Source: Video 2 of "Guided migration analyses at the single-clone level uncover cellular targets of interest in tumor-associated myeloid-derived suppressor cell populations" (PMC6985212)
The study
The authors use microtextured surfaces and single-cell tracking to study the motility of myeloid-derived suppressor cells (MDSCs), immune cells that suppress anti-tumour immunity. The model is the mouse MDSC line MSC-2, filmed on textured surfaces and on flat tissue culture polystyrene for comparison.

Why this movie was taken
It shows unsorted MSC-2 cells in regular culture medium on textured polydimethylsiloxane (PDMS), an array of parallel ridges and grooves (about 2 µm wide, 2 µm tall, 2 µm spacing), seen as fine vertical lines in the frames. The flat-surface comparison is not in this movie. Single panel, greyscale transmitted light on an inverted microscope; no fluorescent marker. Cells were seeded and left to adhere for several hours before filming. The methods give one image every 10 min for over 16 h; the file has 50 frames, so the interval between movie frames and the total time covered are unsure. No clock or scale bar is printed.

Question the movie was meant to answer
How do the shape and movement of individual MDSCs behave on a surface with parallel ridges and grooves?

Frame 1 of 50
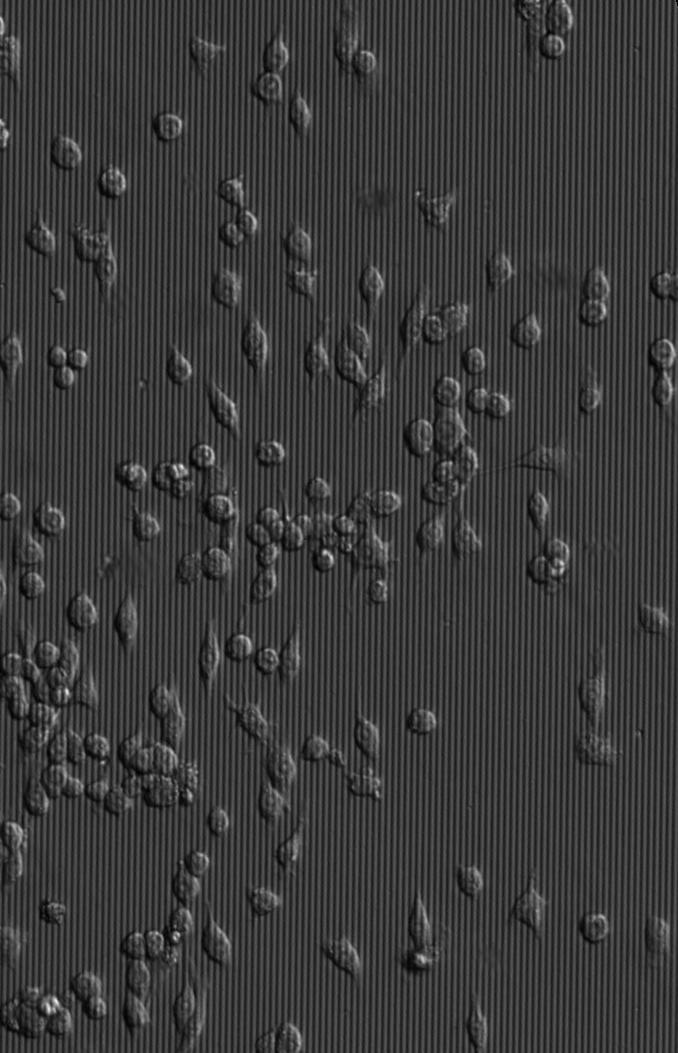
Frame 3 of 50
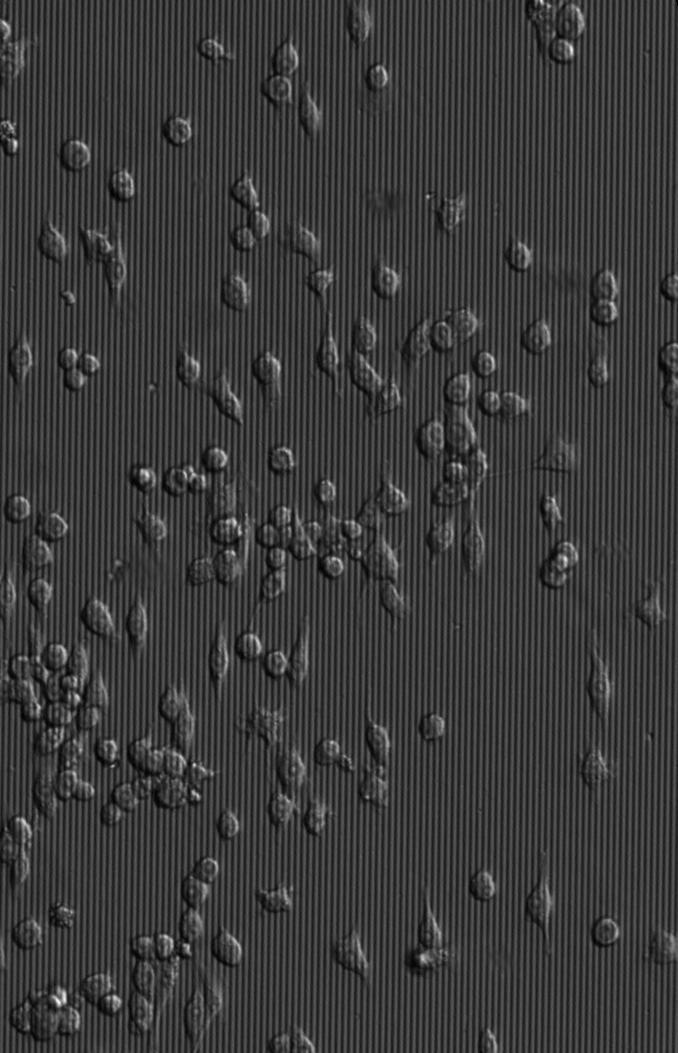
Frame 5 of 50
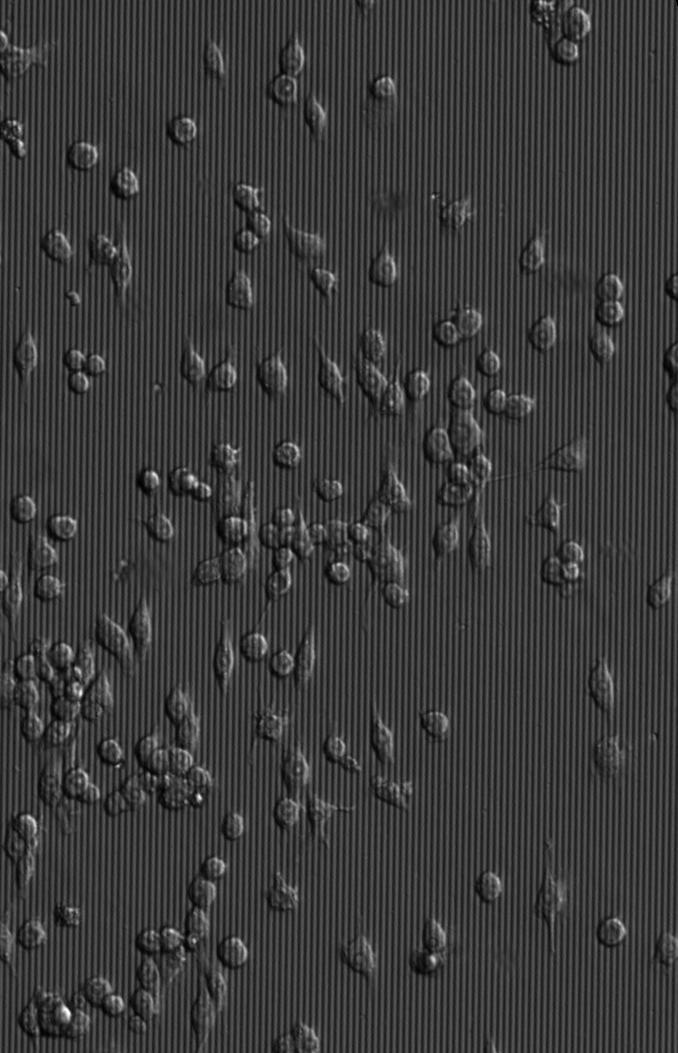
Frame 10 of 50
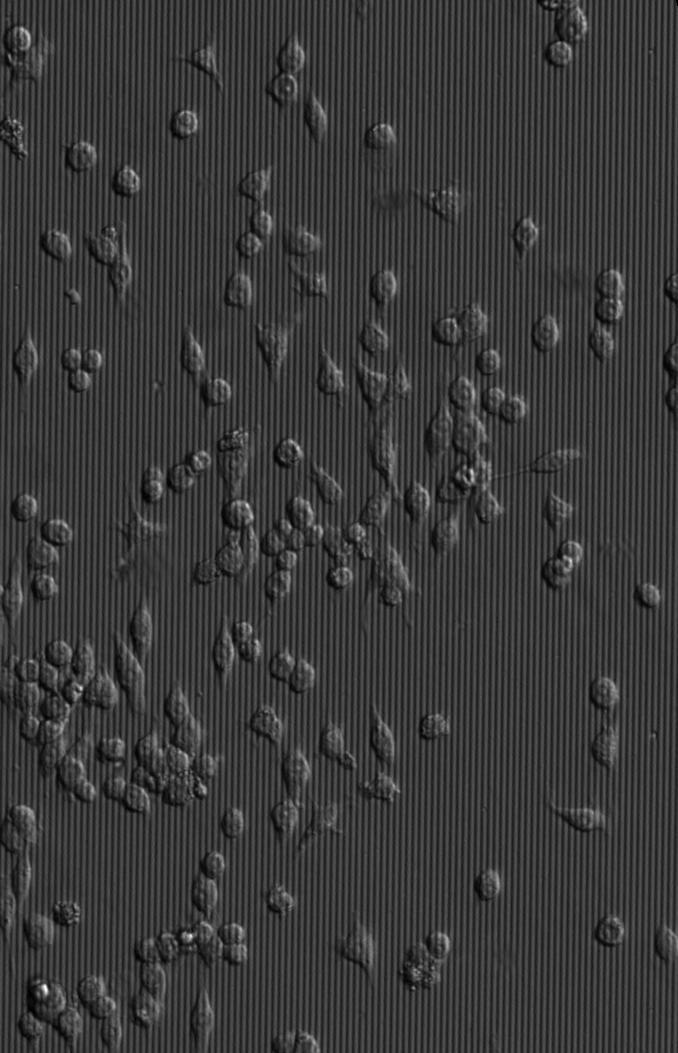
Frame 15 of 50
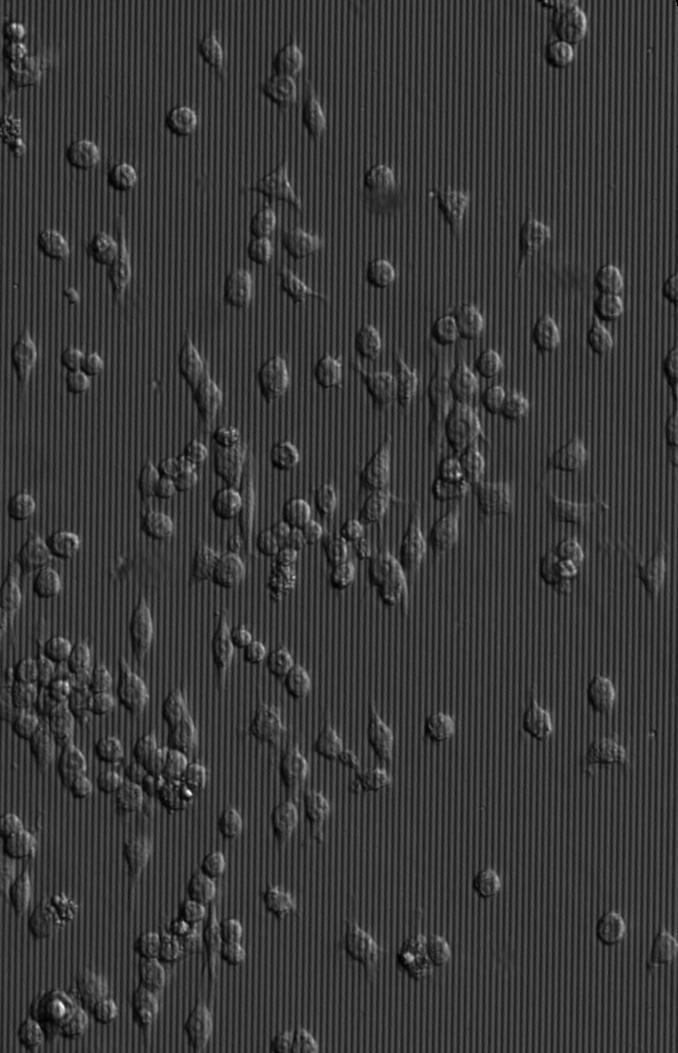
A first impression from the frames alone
A persistently round cell crawls far along the ridges behind a flat sheet, without becoming a spindle. Seen: the cell stays mostly round while advancing one way along the ridges. A thin flat zone lies ahead of it, and it squeezes past two stationary neighbours before resting against others. Known: contact guidance is usually described as elongation, while keratocyte-like cells move behind a broad sheet. Inference: MSC-2 may have a second guided mode in which the ridges set direction without elongating the body. An analysis that sorts motile cells by elongation would miss it.

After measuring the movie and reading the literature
One round immune cell glides along ridges
On a ridged surface, one mouse immune-suppressing cell travelled about 210 micrometres almost perfectly straight along the ridges, pushing a thin sheet ahead of itself while its body stayed mostly round instead of stretching into the usual spindle.

What is not tested comes first. The movie has no actin label, no fast sampling and too few flat-surface tracks to show that ridges are needed, so mechanism is inference, and everything below concerns one cell out of 66 tracks in this movie.

The observation is real. A round cell parts from an elongated partner at frames 1-2 with a faint textured sheet on its forward side. After drift correction, a kymograph along its path is an unbroken diagonal while a dirt spot and neighbours stay level. By hand track it moves 333 px along the ridges and 5 px across, with 0 of 47 steps backward and straightness 0.97: about 213 um if the grating is 4 um, or 14-27 um/h given the uncertain interval. An automatic tracker picked it as the longest run in the movie.

In 13 isolated frames the body's aspect ratio is 1.15-1.36 and in 12 of them it is wider across the ridges; the same tracker reads up to 3.04 on a spindle. Later roundness is judged by eye. The cell deforms around frames 27 and 38-41 while squeezing past two neighbours, and it does not rest at frame 44. The sheet's texture exceeds plain substrate at the side, but exceeds the zone behind only modestly, and not in the earliest frames.

A single stable lamellipodium with a rounded body behind it fits best. Ridge steering is likely: the heading is within 1 degree of the axis, and 11 of 11 straight runs on texture follow the ridges, though some have linking errors. But flat plastic at 0 of 41 tracks against 1 of 215 on texture shows nothing about need. The two other runs here were elongated cells. Sheet plus body is longer along the ridges, so elongation may simply sit in a thin front. 'Keratocyte-like' is loose, since fan-shaped cells are elongated perpendicular to travel. The partner may have set the direction. A distinct mode is not shown.

None of the 4 other movies repeats the full behaviour; 2 of 3 sorted-cell movies have shorter runs of mostly round cells without a clear sheet.

The paper plots speed and distance, and this cell fits those ranges, but it ties motility to alignment and does not describe round movers. Nearest opened is ridge-steered actin in neutrophil-like cells; T cells, by contrast, follow lanes after elongating. What remains new is one well-documented MSC-2 cell, worth a labelled follow-up.

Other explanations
1) Ordinary contact guidance with the elongation hidden in a thin, low-contrast front (about 45%; overlaps the best explanation as a description). For: sheet as wide as the body and 20-40 px long along the ridges. Against: no taper or tail; nearby spindles look different (aspect ratio up to 3.04 by the same tracker). Needed test, not run: segment body plus sheet. 2) Spindle phases between frames (about 7%). For: 10 or 20 min gaps. Against: steps average about a quarter of a body length, always forward; 0 of 13 gives a 95% upper bound of about 21% of time as spindle if frames are independent. 3) Track joins different cells (about 3% to frame 40, perhaps 15% after 46). Against: continuous kymograph, steps at most 13 px against a 32 px body. 4) Drift or flow (<2%). Against: dirt spot and neighbours stay level. 5) Round cell carried by a separate flat cell (about 5%). Against: no second nucleus seen, constant spacing. Not excluded. 6) Direction chosen by parting from the frame-1 partner, which leaves the opposite way, or by attraction to the cluster, with ridges giving only the axis (about 25%). Untestable here. 7) Persistent motion that would also occur on flat plastic (about 15%). Against: 0 of 41 flat tracks, but underpowered.

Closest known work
Nearest opened: PMC9092214 (passages read): neutrophil-like HL60 cells on parallel nanoridges, where ridges steer actin waves along their axis. Same: ridges direct protrusion in a leukocyte-like cell. Differs: 1.5 um-spaced nanoridges, electric field, minutes-long imaging, and ridges break up the single lamellipodium rather than keep it. What is left as new: one MSC-2 cell keeping a round body behind a single sheet over about 210 um. Also: PMC6985212 (source, opened): same movie, links motility to alignment, does not describe round movers. PMC9563996 (opened, passages): Dictyostelium switching between amoeboid and persistent fan-shaped motion; no topography, and fans are elongated perpendicular to travel, unlike this cell's long footprint. PMC10557721 (opened, passages): amoeboid T cells typically ignore adhesive lanes and follow them once elongated after septin inhibition; points the other way from this cell. Not opened, search results only: PMC5039689 and PMC3086868 (keratocyte fans), PMC6799977 (mode-switching model), PMC3176770 (Schwann cells on wide grooves).

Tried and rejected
Automatic body segmentation after frame 14 failed (dirt spot, touching neighbours) and is not used. First population segmentation was spoiled by edge filling and replaced in a check. Direct frame-1-to-N registration was noisy in x; cumulative registration checked against the dirt spot was used. A round-versus-elongated test across the population is underpowered: 3 runs of 66 tracks here, clumped cells lost, and some candidate runs in other movies (Video 3 frames 8-17, Video 4 frames 26-33) begin with a merged or abruptly changing shape. The tracker lost the focal cell after frame 22, so its run counts are lower bounds. Texture behind the cell was not cleanly lower than ahead in early frames. Nine keyword searches found no match; that does not prove absence.

